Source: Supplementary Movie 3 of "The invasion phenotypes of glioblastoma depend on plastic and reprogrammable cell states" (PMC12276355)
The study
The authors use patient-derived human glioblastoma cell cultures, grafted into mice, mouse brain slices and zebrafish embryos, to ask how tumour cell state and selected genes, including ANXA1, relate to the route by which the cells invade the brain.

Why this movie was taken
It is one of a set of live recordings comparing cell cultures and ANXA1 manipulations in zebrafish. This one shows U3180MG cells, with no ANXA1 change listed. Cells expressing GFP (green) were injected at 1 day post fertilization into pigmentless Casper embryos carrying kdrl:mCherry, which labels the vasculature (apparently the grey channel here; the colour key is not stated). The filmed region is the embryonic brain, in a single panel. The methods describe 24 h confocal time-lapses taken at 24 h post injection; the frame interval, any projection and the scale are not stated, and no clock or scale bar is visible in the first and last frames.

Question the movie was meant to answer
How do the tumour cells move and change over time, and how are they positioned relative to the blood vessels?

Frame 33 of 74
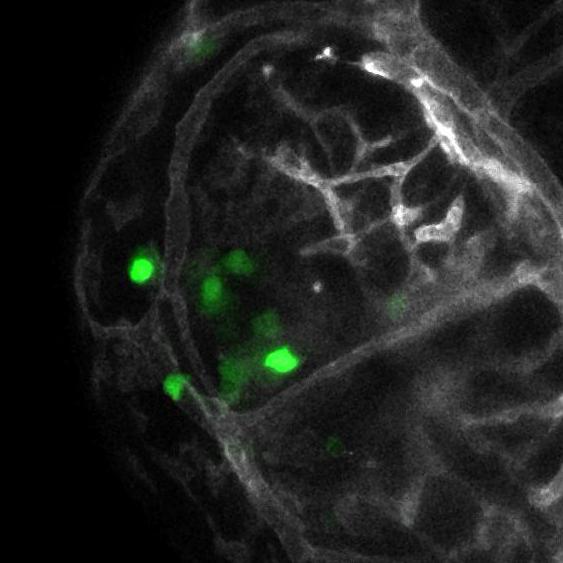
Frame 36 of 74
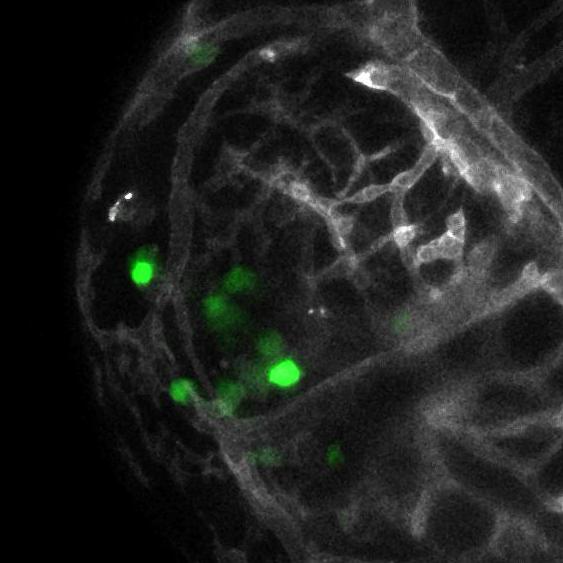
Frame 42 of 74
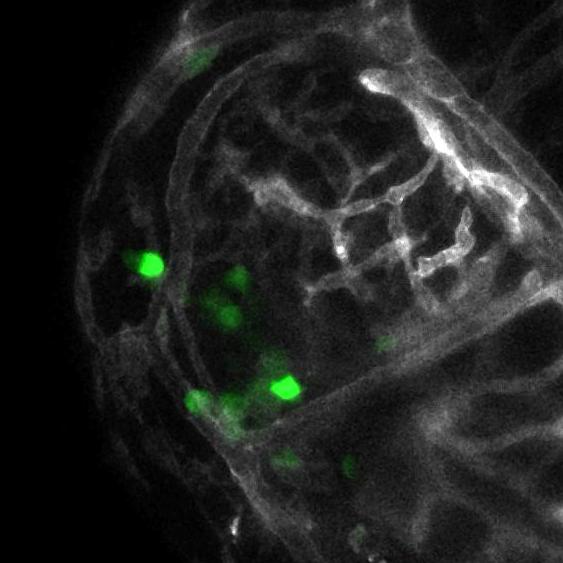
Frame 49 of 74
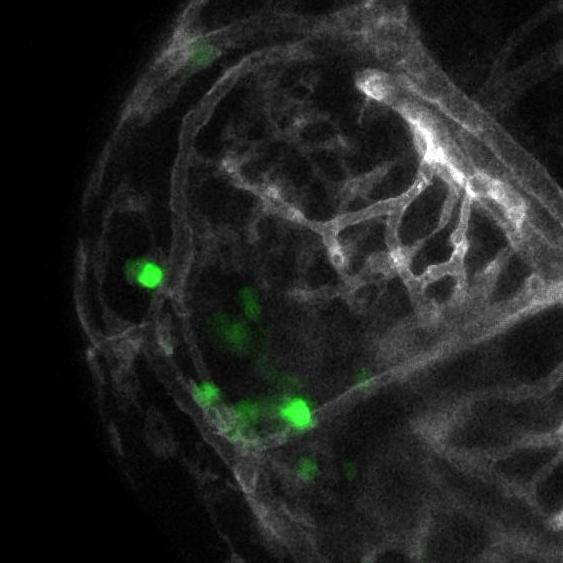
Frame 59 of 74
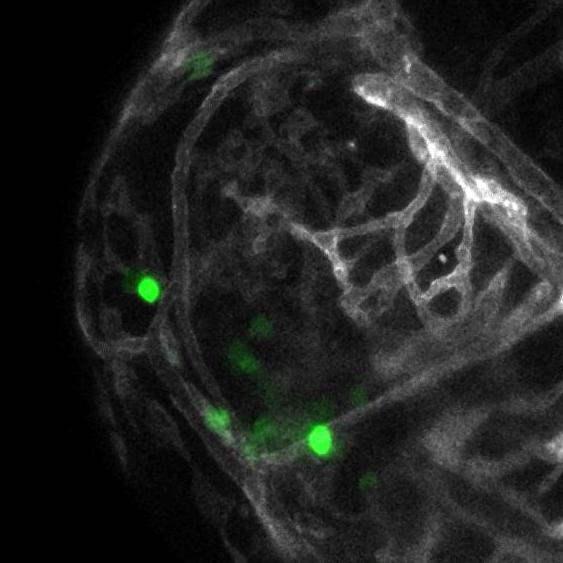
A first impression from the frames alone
Bright mCherry specks sit at the vessel-joining site as new links appear. Seen: a bright speck lies in the avascular gap at frame 44, beside the descending endothelial process at frame 46 and at its end at frame 48. By frames 51-53 the process runs on toward the lower mesh, and the neighbouring angled segment is linked to the large vessel. Established knowledge: brain macrophages or microglia can help endothelial tip cells meet and fuse. Inference: the specks could mark phagocytes assisting anastomosis, or could be endothelial fragments shed during fusion. The notes treat the specks as patrolling debris carriers and do not connect them with joining sites.

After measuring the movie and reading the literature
Bright specks pass vessels that have just rejoined
Bright roaming specks cluster briefly where two small brain vessels reconnect in one fish embryo, but the close approach comes after the vessels are already linked, so these movies do not show that the specks help.

The first reader saw bright specks in the vessel channel where two deep midbrain vessels appear to join the large vessel above, and asked whether they were phagocytes helping tips to fuse or fragments shed by fusion. Macrophage labelling, depth, faster sampling and depletion are needed to decide, and these movies offer none of them.

The specks are real. In frames 44, 46, 47 and 48 compact bodies lie in or beside the gap. In the 2D view one touches the descending sprout in 46 and one sits on its flank in 48.

The association is not plain background. Keeping only strong, isolated specks, this spot is visited in three of five frames, matched by about 1% of other windows there and 2% of other sites at that time. I chose the spot and window after seeing the specks, so this is a warning and not a statistic. A looser count was less striking.

The order nevertheless speaks against bringing tips together. The angled segment reaches the large vessel at 44-45, when the frame-44 speck is 64 pixels away, and the descending strand can be followed to the lower junction in 45, with no free speck seen in the gap. The close approach is at 46. Over the three joining events I could score, none had a close speck before or at contact; two, neighbours sharing the same specks, had one soon after; the third, in Movie 5, had none clearly separable from vessel. The specks do not stay two frames in one place.

The links are also not clearly new. The angled segment was tied to the large vessel by a thin strand at about frames 14-27, which faded and returned; the descending route was faintly spanned for much of the movie, by eye. Strong specks pass within 40 pixels at 59, 61 and 62 without a link forming.

I therefore favour motile bodies, probably phagocytes carrying endothelial material, passing vessels that were remodelling anyway (about 70%). Attraction to the site afterwards (15%) and real assistance or stabilisation (8%) remain open. Identity and cause are untested, and the claim covers one embryo.

The source paper does not report this; Supplementary Fig. 12A shows the same embryo with only tumour cells marked. The ideas are in print: zebrafish microglia clear dying brain endothelium but are dispensable for pruning, midbrain vessels thin and collapse at this stage, and macrophages support reconnection after rupture. Fantin 2010, the chaperone paper, could not be opened.

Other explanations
1. Specks drawn to the site after joining or by remodelling, for example to clear debris (about 15%). For: visits in 46-48 follow contact; unusual frequency; microglia clear dying endothelium in print. Against: no dying segment seen; no dwell.
2. Phagocytes assist joining or stabilise the link (about 8%). For: speck touching the sprout in 46, before the strand thickens in 47-49; unusual frequency. Against: 0 of 3 joining events has a close speck before or at contact; no dwell; no marker or depth.
3. Endothelial fragments shed at fusion (about 5%). For: same channel, compact. Against: similar moving specks at 40-43 (steps 46, 35, 19 px) and across the head earlier.
4. Imaging artefact (about 2%). Against: bodies wider than a pixel, several-fold over background, plausible paths; no repeated frames (mean differences 5.6-9.6).

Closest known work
Nearest opened: PMC6031709: zebrafish brain microglia migrate to and engulf apoptotic endothelial cells, yet are dispensable for pruning. Same: tissue, remodelling vessels, a route to kdrl-labelled phagocytes. Differs: labelled microglia; pruning, not joining.
PMC5493593 (opened): zebrafish macrophages support endothelial cells until they reconnect after rupture. Same: the proposed function. Differs: hypoxia-induced rupture, identified macrophages.
PMC3419171 (opened): midbrain vessels thin, collapse and are eliminated; macrophages not required for pruning. Same: region and stage. Differs: not about specks or joining.
PMC2938310 (Fantin 2010; tried, not in the open collection; title as cited): tissue macrophages as chaperones for vascular anastomosis, which is the first reader's hypothesis.
PMC12702683 (abstract only): zebrafish cerebral tip cells extend and retract before reaching targets.
Left as new: only an anecdote from one embryo, that unidentified specks pass two links just after they reform.

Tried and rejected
First speck detector and looser transient detector also caught vessel edges; the stricter one was run as a check and strengthened the local clustering, which I now report. Fixed-position kymograph for the descending strand lost it through drift. The Movie 5 detector count (455 events in 52 of 55 frames) was discarded for viewing. The frame 9-17 attachment of the angled segment was not scored as a joining event: a faint strand may already be present at 9-11, although no free speck was seen beside it.

